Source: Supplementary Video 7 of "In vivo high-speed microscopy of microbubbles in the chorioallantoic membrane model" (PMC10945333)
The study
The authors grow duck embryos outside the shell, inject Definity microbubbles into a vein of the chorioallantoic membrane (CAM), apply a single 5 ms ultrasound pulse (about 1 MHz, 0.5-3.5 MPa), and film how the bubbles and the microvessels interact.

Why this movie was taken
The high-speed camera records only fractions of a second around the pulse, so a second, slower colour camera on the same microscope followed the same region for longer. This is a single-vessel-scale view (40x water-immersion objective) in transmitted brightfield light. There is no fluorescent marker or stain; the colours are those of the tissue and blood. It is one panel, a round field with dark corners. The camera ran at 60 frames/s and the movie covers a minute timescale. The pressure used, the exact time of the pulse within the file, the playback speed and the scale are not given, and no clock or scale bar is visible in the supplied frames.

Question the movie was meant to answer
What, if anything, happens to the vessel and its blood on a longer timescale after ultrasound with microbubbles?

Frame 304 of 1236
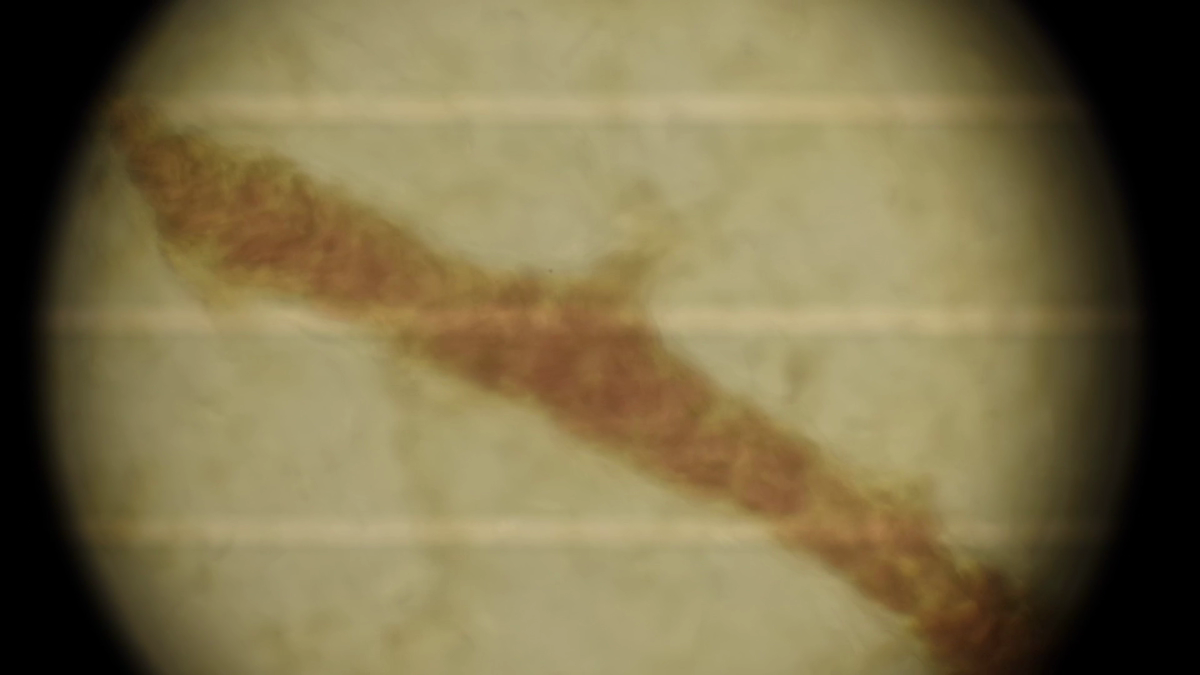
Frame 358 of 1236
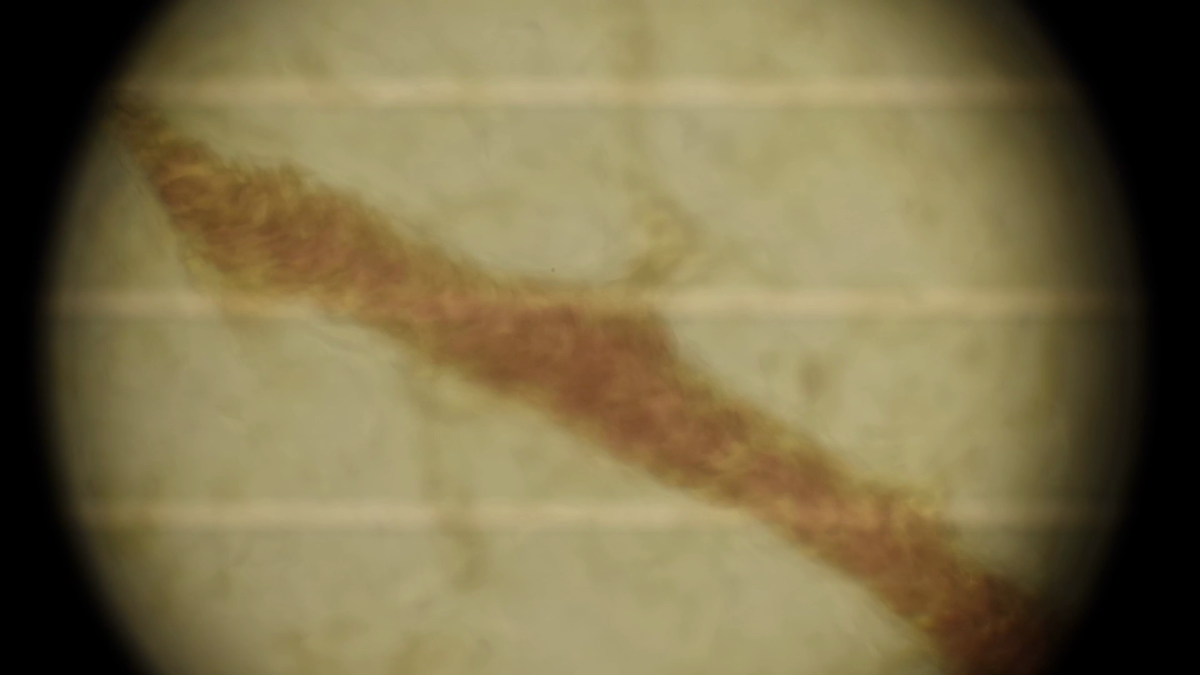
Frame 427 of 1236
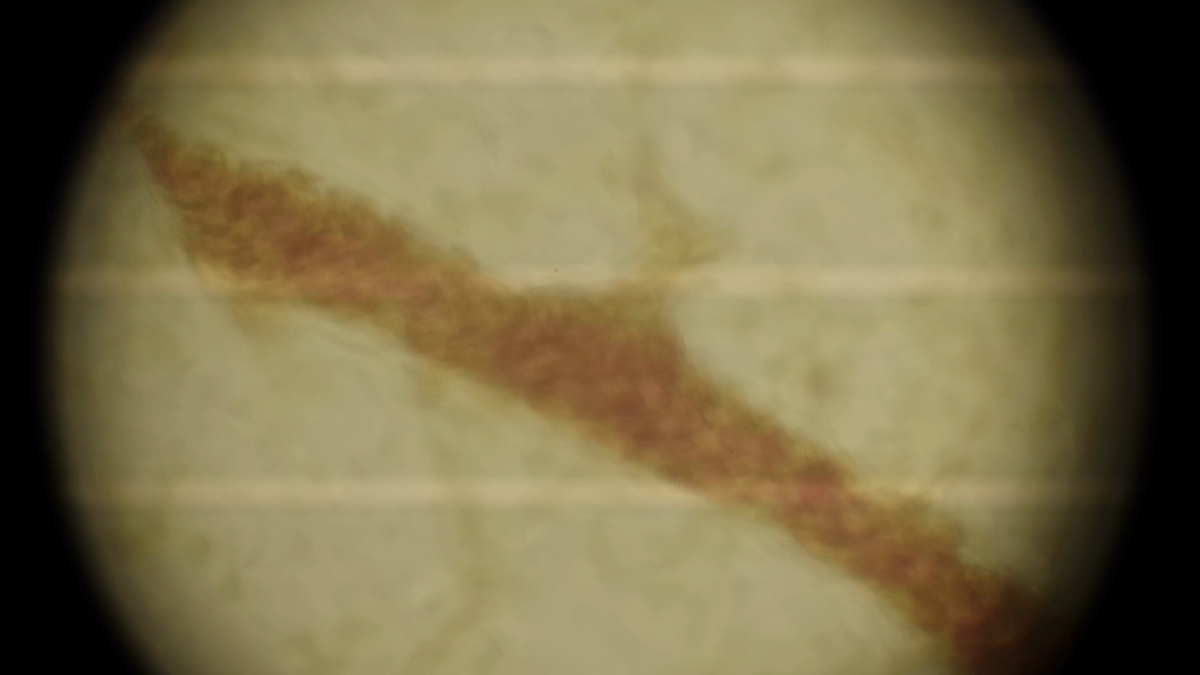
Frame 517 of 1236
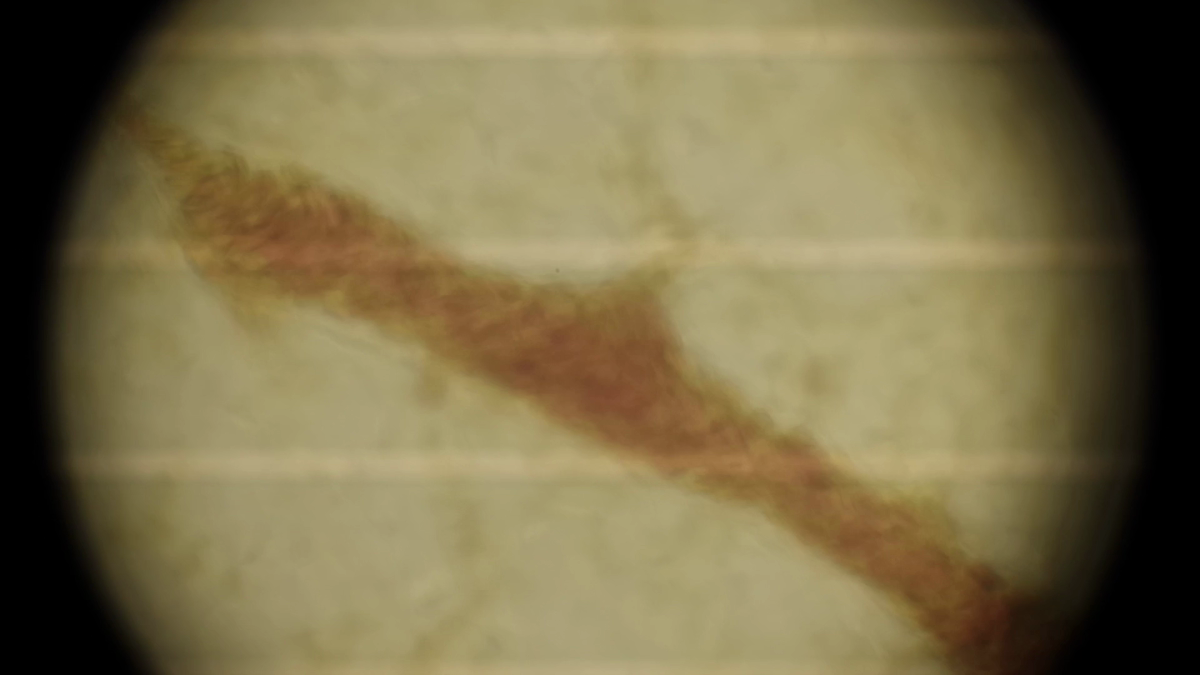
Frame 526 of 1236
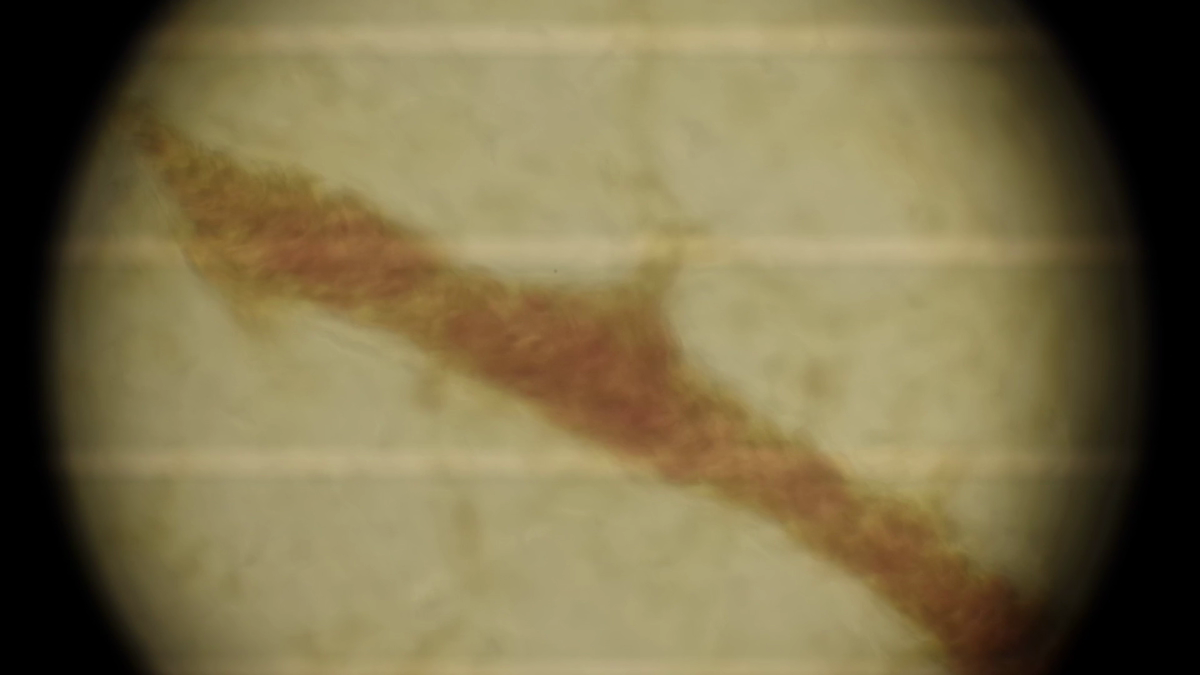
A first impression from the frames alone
Two tight segments alternate with wide ones, giving a beaded vessel. Seen: the waist and the outer far limb fall below their width before the distension, while the junction and middle far limb stay wide and the limb beyond returns roughly to its start. Passive recoil alone would not be expected to overshoot at two sites only. Inference: bubbles may have triggered contraction locally, or wall cells in the wide segments may be injured and unable to contract. The second reading would make the wide parts, not the narrow ones, the damaged sites.

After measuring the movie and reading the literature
Vessel narrows in patches after ultrasound-bubble pulse
In one vessel of a duck embryo membrane, after one ultrasound pulse with microbubbles, the vessel first swelled everywhere, then at least two stretches narrowed below their starting width while the branch point stayed swollen and the blood slowed; the authors' own figure already marks constriction on both sides of the branch point.

What cannot be settled comes first. No contraction blocker, wall-cell stain, bubble map or untreated vessel is available, so the cause of the narrowing is untested. Everything below concerns one vessel and one pulse.

Between frames 46 and 49 the whole visible vessel widens; all 7 measured segments reach 122-134% of their start. It then narrows unevenly. I measured the blood column with 5 edge criteria. The upper-left end and the waist end narrower than they began in 5 of 5, although the waist change is negligible in one (49 to 47 px). The junction ends wider in 5 of 5. By half-maximum width the waist ends at 75% of baseline, the upper-left end falls to 54% and partly reopens to 65%, and the junction stays at 115-128%. Width variation along the axis goes from 0.079 to 0.18. The uneven outline is therefore real, and it crosses the brightness jump at frame 529 smoothly.

The first reader's map is only partly right. The tightest site is the upstream end, which they took as back to its start. Their outer-limb overshoot appears in 3 of 5 criteria and integrated absorbance there rises, so I do not keep it. Their wide middle limb appears in 3 of 5.

Blood runs from upper left to lower right and slows from about 11 to 4 px/frame while still moving through the dark junction. With the tightest site upstream, pressure downstream may fall, and a vessel losing pressure can narrow passively below its start. The claim that recoil would not overshoot is thus unsafe. Pressure loss alone does not explain the wide junction, so patchy active constriction is the better account of the upper-left end and waist, at about 60%. Paralysed wall at the junction remains possible but branch shape and packed blood explain it too, and the left bulge did recover by relative width.

Of five other movies, one (Video 13) shows thin limbs beside a swollen branch point, by eye; Video 8 narrows overall, Video 9 only widens, and two are too short.

The paper already draws most of this: Figure S7B-i, apparently this vessel, has constriction arrows on both sides of the wide junction at 1 min, and the legend calls it local vasoconstriction. Ultrasound-induced spasm in chick CAM and pearl-string constriction around bleeding in mouse brain are known. What is left is a measured profile, a stronger upstream clamp and an untested idea about the wide part. I score it low.

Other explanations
1. Passive fall in pressure below the upper-left clamp (about 20% as main cause at the waist; the likelier account of any outer-limb narrowing). For: narrowing and slowing develop together and the tightest site is upstream, so recoil below the start is possible, contrary to the first reader. Against: the junction stays above 115%. Pressure was not measured.
2. Injured or paralysed wall at the junction (about 15-20%, as an addition). For: the junction never recovers. Against: branch geometry widens the measured profile; packed slow blood could hold it open (integrated absorbance 13.5 to 40); the left bulge returns to baseline by relative width; no injury marker.
3. Compression by leaked blood or fluid (about 10%). For: the legend says hemorrhage was induced. Against: no red cloud seen beside the waist or outer limb.
4. Artefact of focus, drift, blood density or edge criterion: about 5% for the upper-left end, 10% for the waist, 40% for the outer limb.

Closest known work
PMC10945333 (source, opened): nearest. Two constriction sites drawn around a wide junction in apparently the same vessel; left as new is only the width profile over time, the stronger upstream narrowing and the measured slowing.
PMC9232457 (opened): ultrasound alone (3 MHz continuous, 60 s) gives vasospasm in chick CAM, to 77% at 3 min and 57% at 8 min, with no apoptosis in the wall. Differs in exposure, no microbubbles, minutes-long onset, and mean diameters in the passages read.
PMC8395146 (opened): pearl-string, bottleneck and global arteriolar constrictions around blood in mouse pial vessels. Same beaded shape; other cause, organ and timescale.
PMC7077429 (search opening only): vessel spasm after mild brain trauma.
PMC11798480 (search opening only): microbubbles in brain microvessels.

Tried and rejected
Single-frame thresholded widths: patchy blood breaks the mask (frame 43). Static clot at the junction: texture keeps moving through it. Splice at 529 as cause: widths fall before it. Pre-existing waist: not a narrowing at baseline by relative width. Videos 10 and 12 as repeats: millisecond recordings. A firm outer-limb overshoot: dropped, only 3 of 5 criteria agree and integrated absorbance rises.

